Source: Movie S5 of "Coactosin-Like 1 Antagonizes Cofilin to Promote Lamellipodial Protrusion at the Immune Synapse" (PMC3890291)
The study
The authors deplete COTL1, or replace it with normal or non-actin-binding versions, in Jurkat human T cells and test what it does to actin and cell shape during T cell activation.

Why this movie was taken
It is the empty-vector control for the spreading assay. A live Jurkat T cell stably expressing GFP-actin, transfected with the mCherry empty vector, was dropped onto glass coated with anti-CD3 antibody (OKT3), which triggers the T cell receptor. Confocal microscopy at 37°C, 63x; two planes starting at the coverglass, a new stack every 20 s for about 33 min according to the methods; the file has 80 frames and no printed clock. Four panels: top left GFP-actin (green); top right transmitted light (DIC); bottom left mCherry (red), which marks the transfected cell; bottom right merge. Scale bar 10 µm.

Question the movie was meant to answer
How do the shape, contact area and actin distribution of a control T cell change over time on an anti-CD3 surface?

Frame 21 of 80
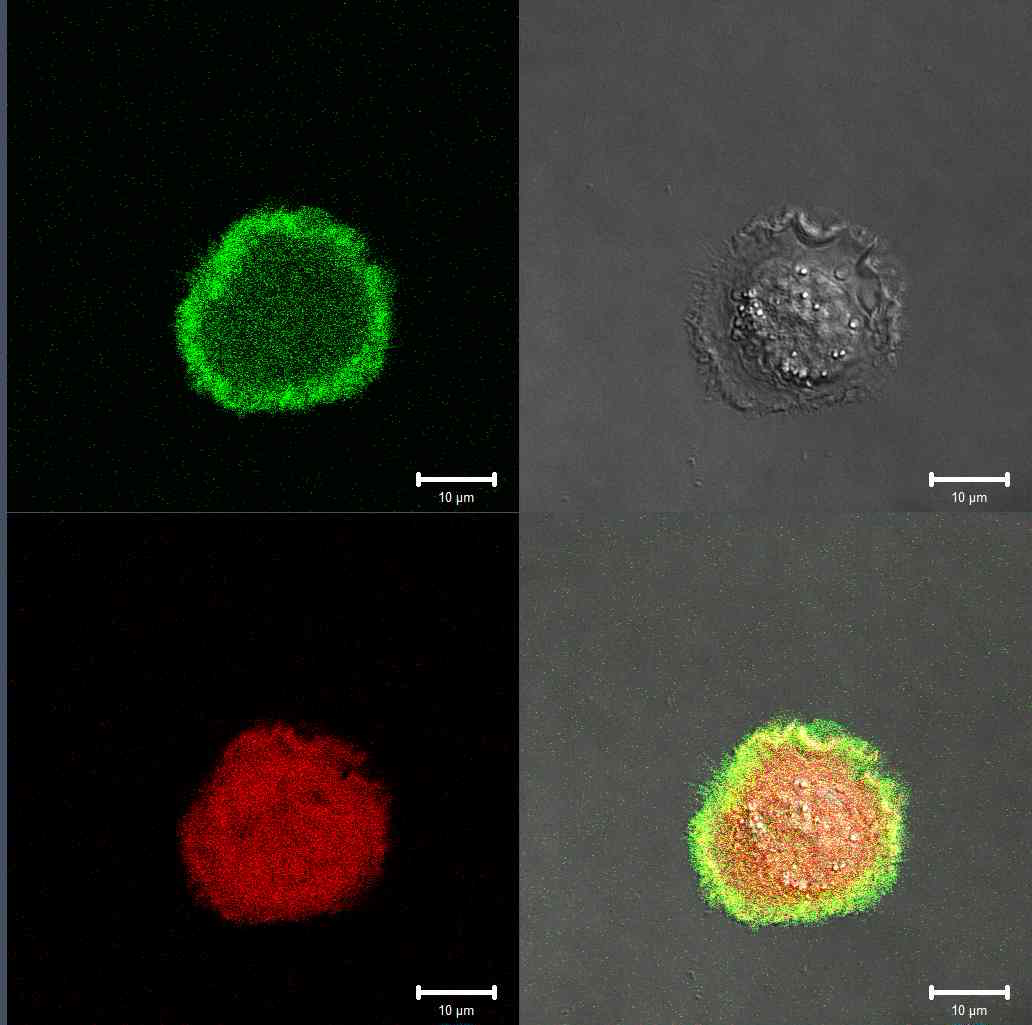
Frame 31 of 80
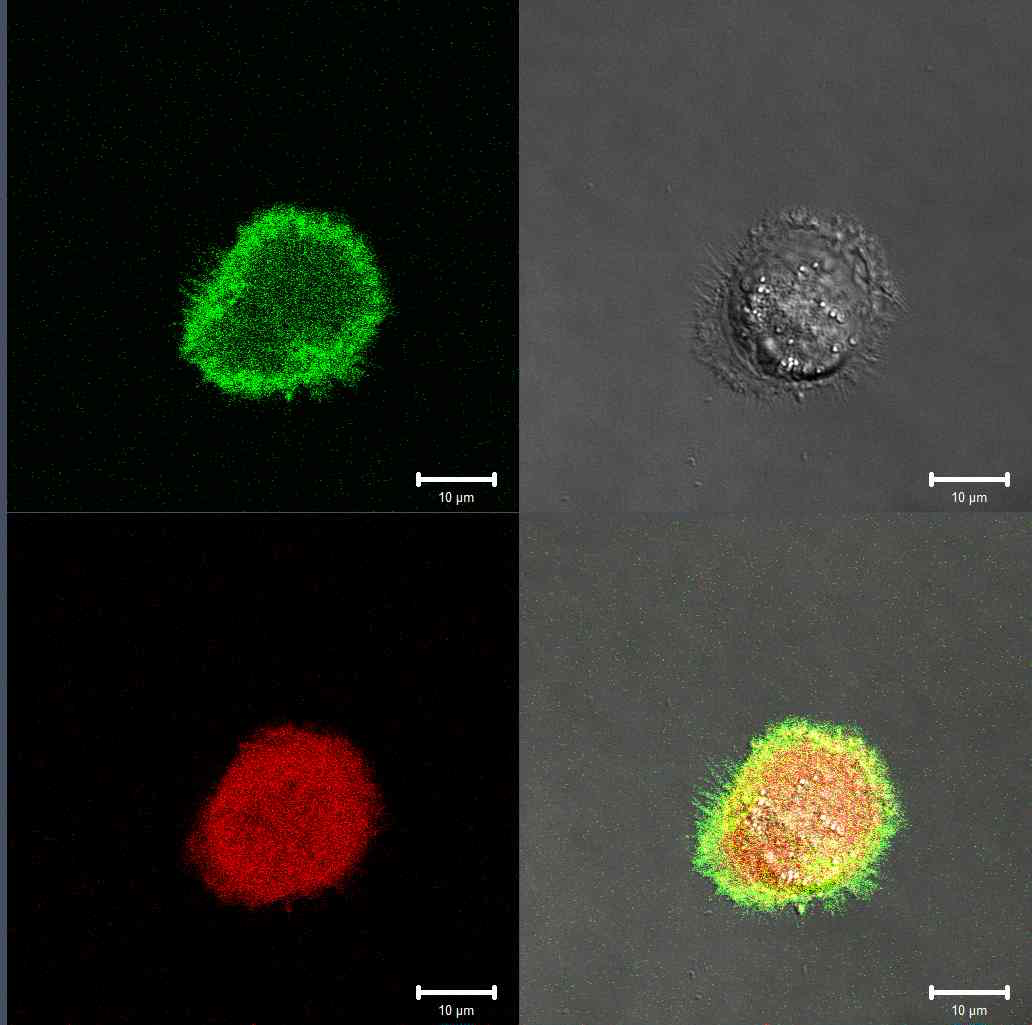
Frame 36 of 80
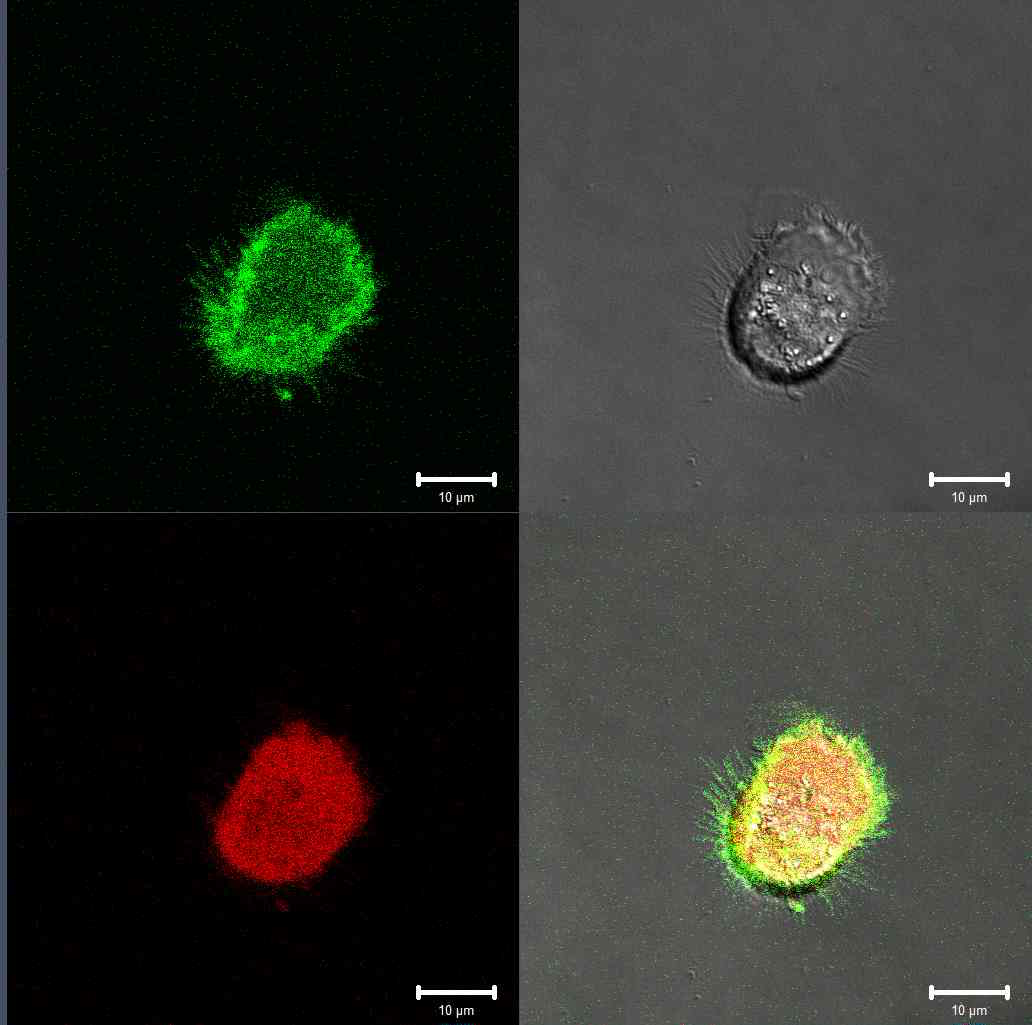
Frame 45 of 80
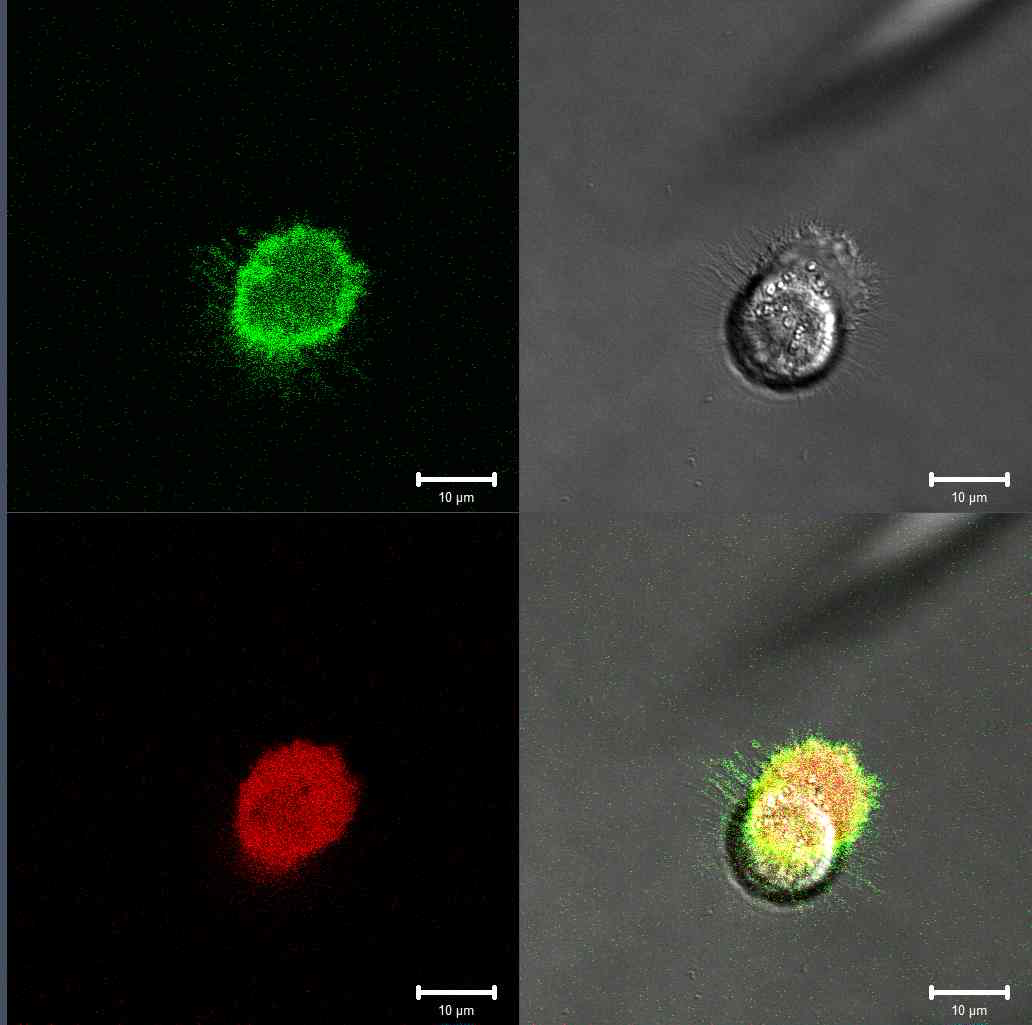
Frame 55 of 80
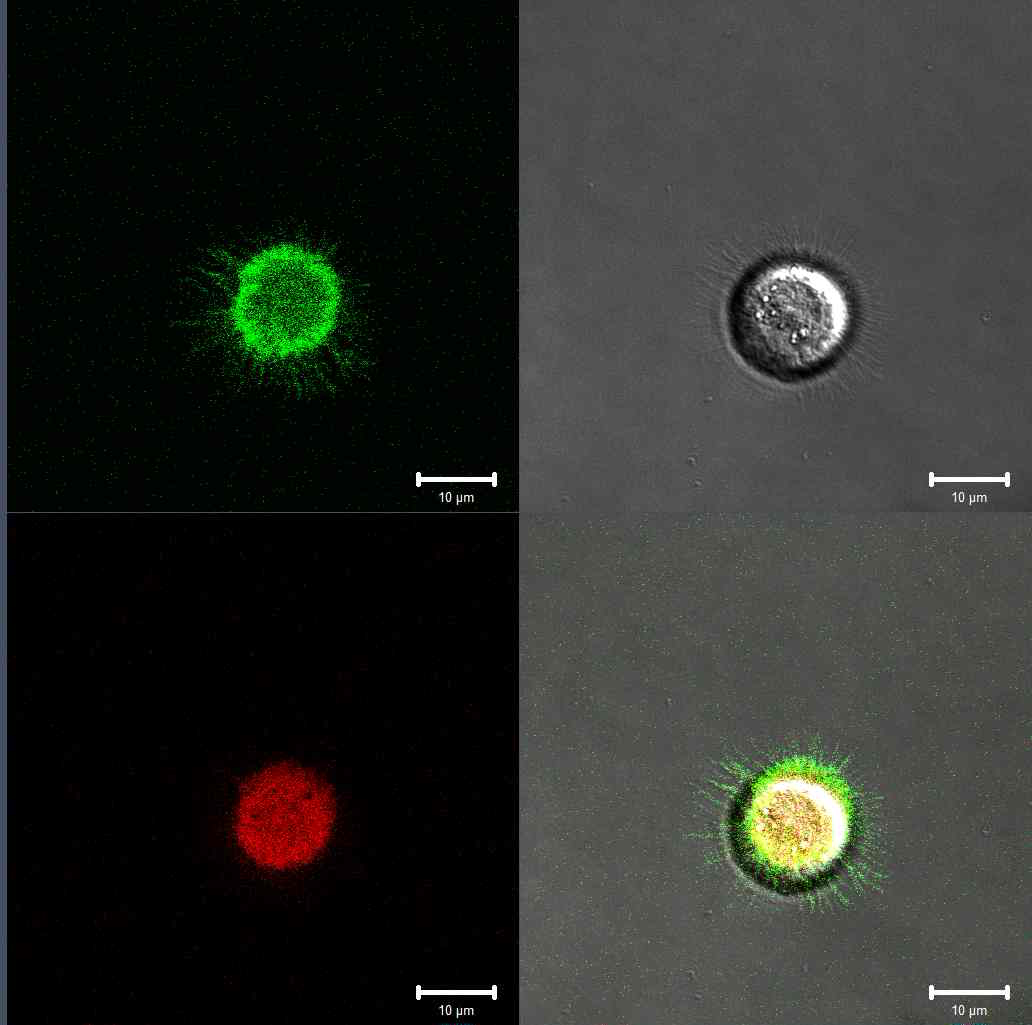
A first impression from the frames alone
Transient front-rear polarity: body and contact separate by several µm, then realign, like an abortive switch from synapse to motile cell. Frames: body and contact are concentric in frames 10-21. By frames 41-45 the rounded body overhangs the lower-left edge, with fibres behind it, while a flat ruffled skirt persists at the upper right. The two centres lie roughly 5-7 µm apart by eye; by frame 55 they nearly coincide and the skirt is gone. T cells are known to break synapse symmetry when they change from stationary to motile. Inference: the cell polarises but cannot complete translocation, perhaps because of rear tethers. The other reading is passive lopsided peeling with the body recoiling toward the detached side.

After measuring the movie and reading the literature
T cell lets go one side first
In one control T cell on an activating surface, the lower-left edge let go about four minutes before the upper-right edge, leaving the rounded body about 5 µm off-centre for a few minutes, with no sign that the edge or the body moved forward as in crawling.

When a T cell meets an anti-CD3 surface it flattens into a disc edged with actin, then withdraws. The first reader saw the rounded body and its footprint part company for a few minutes in this control cell, and proposed a failed switch to crawling. No myosin, centrosome or rear marker was labelled, so the direct test of that idea cannot be run; what follows rests on geometry in one cell.

The separation is real. Debris stays fixed, yet the footprint's centre moves about 3.4 µm up and right between frames 20 and 43 and then returns. Body and footprint centres are near 1 µm apart early, about 5 µm apart around frames 41-45 (4.2 by granules, 4.9-5.8 by ring fit), and under 1 µm from frame 59 by ring fit. Transmitted-light shading lies close to this axis but cannot move a fluorescent footprint, and mCherry agrees with GFP.

The edge movements speak against crawling. From frame 31 to 43 the lower-left edge lost about 6 µm and the upper-right less than 1; from 43 to 55 the order reversed, 0.2 against almost 4. The supposed front did not advance apart from a faint protrusion at the top in frames 33-37 that pulled back. The body's lower-left rim moved outward, away from that front, and returned. Skirt features streamed inward at roughly 2-3 µm/min, so that sector probably kept assembling while the rest collapsed. The cell ended round with fibres on all sides. The simplest account is uneven rounding-up: one side lets go, the body leans over it, and the other side follows some four minutes later. What sets the order is untested. A nudge by objects passing at frame 22-23 is unlikely but not excluded.

It did not repeat: in S7, the only other movie with well-spread cells, neither of two cells exceeded 2.2 µm, although their edge timing scattered nearly as much. S6 and S8 barely spread; S1 is side-on.

The paper reports retraction after about 5 min, ruffling and retrograde flow, and shows a vector cell's actin in Fig. 4A, but the parts read give no offset or edge order; Figure S1 is unrelated. T cell symmetry breaking before motility is established (PMC7049817), as is rounding with retraction fibres (PMC10165398). This is an ordinary variant of retraction; the motile-switch reading remains possible but unsupported.

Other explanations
1. Abortive synapse-to-motile switch (first reader), about 20%. For: rear-first retraction with a retained ruffling, flowing front is how symmetry breaking can begin. Against: no net advance of the front, body rim moves the other way, no translocation, the second side simply follows. The decisive test (myosin II, centrosome, rear marker) cannot be run: none is labelled.
2. DIC shear or shading as a full account, under 5%. For: the shear axis (about 40° above horizontal) lies near the polarity axis and may bias outlines. Against: the fluorescent contact itself moves relative to fixed debris, GFP and mCherry agree, and the same optics and ring fit give 0.4-0.7 µm once the cell is round. Tilt or overhang in height is compatible with rounding and cannot be separated with two planes 0.3 µm apart (the text prints mm).
3. Drift, focus or medium flow, about 5%. Out-of-focus objects pass at frames 22-23 and 45, and several sectors cross 20% loss at frame 23, which counts for a nudge. Against: debris fixed, the 150° flank was already shortening by frame 15, the main collapse (31-43) lies between the events.
4. Rear tethers blocking translocation: untested; fibres appear wherever the edge withdraws, finally on all sides.

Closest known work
Nearest: PMC7049817 (opened). Primary mouse CD4 T cells on anti-CD3/ICAM-1 hold symmetric synapses about 10 min, then elongate, break symmetry and become motile as WASP foci and tension fall; local myosin II inhibition at one edge deflects the centre of mass. Same: symmetric contact becomes lopsided after about 10 min. Different: those cells become motile; here a Jurkat cell's contact shrinks and rounds. Left as new: only the edge order and body-contact offset in one Jurkat cell.
PMC5775504 (opened): primary T cells alternate synapse and kinapse on anti-CD3/ICAM-1. No body-contact offset in passages read.
PMC10165398 (opened): HeLa rounding after partial adhesion loss, ROCK-dependent, with retraction fibres. Similar rounding, different cell and trigger.
PMC10715734 (opened): B cells spread then contract on antigen through N-WASP/Arp2/3 and myosin II. Edge order not found in passages read.
PMC6898998 (opened): Jurkat vs primary actin; passages returned were not informative.
Sims 2007 (PKC-theta/WASp) not found as open text; known only as a citation.

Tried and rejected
DIC line integration left streaks. DIC-contrast masks merged body and skirt in frames 10-48, so their centroids were dropped. Peripheral GFP is slightly brighter at lower left (146 vs 126 at frame 44), so no front enrichment.
Measurements against or weakening my reading: S7 right cell is itself offset by about 2 µm early (frames 20-26) and again near 42, so some offset is ordinary; S7 sector half-times scatter by 14 (left, frames 47-61) and 10 frames (right, 52-62), close to the 16 frames in S5, so the timing spread alone is not distinctive; granule centroids give only 4.2 µm and little body recoil; the rim fit to the lower left gave 2.5 µm at frame 56 and did not settle near 1 µm until about 74; one flow window (66°, frames 43-48) gave an outward value, +5.25 µm/min at r = 0.31, as weak as background. A faint short protrusion at the top in frames 33-37 raised the 90° sector to 13.7 µm at frame 33 before it fell; it is the only outward event near the putative front.

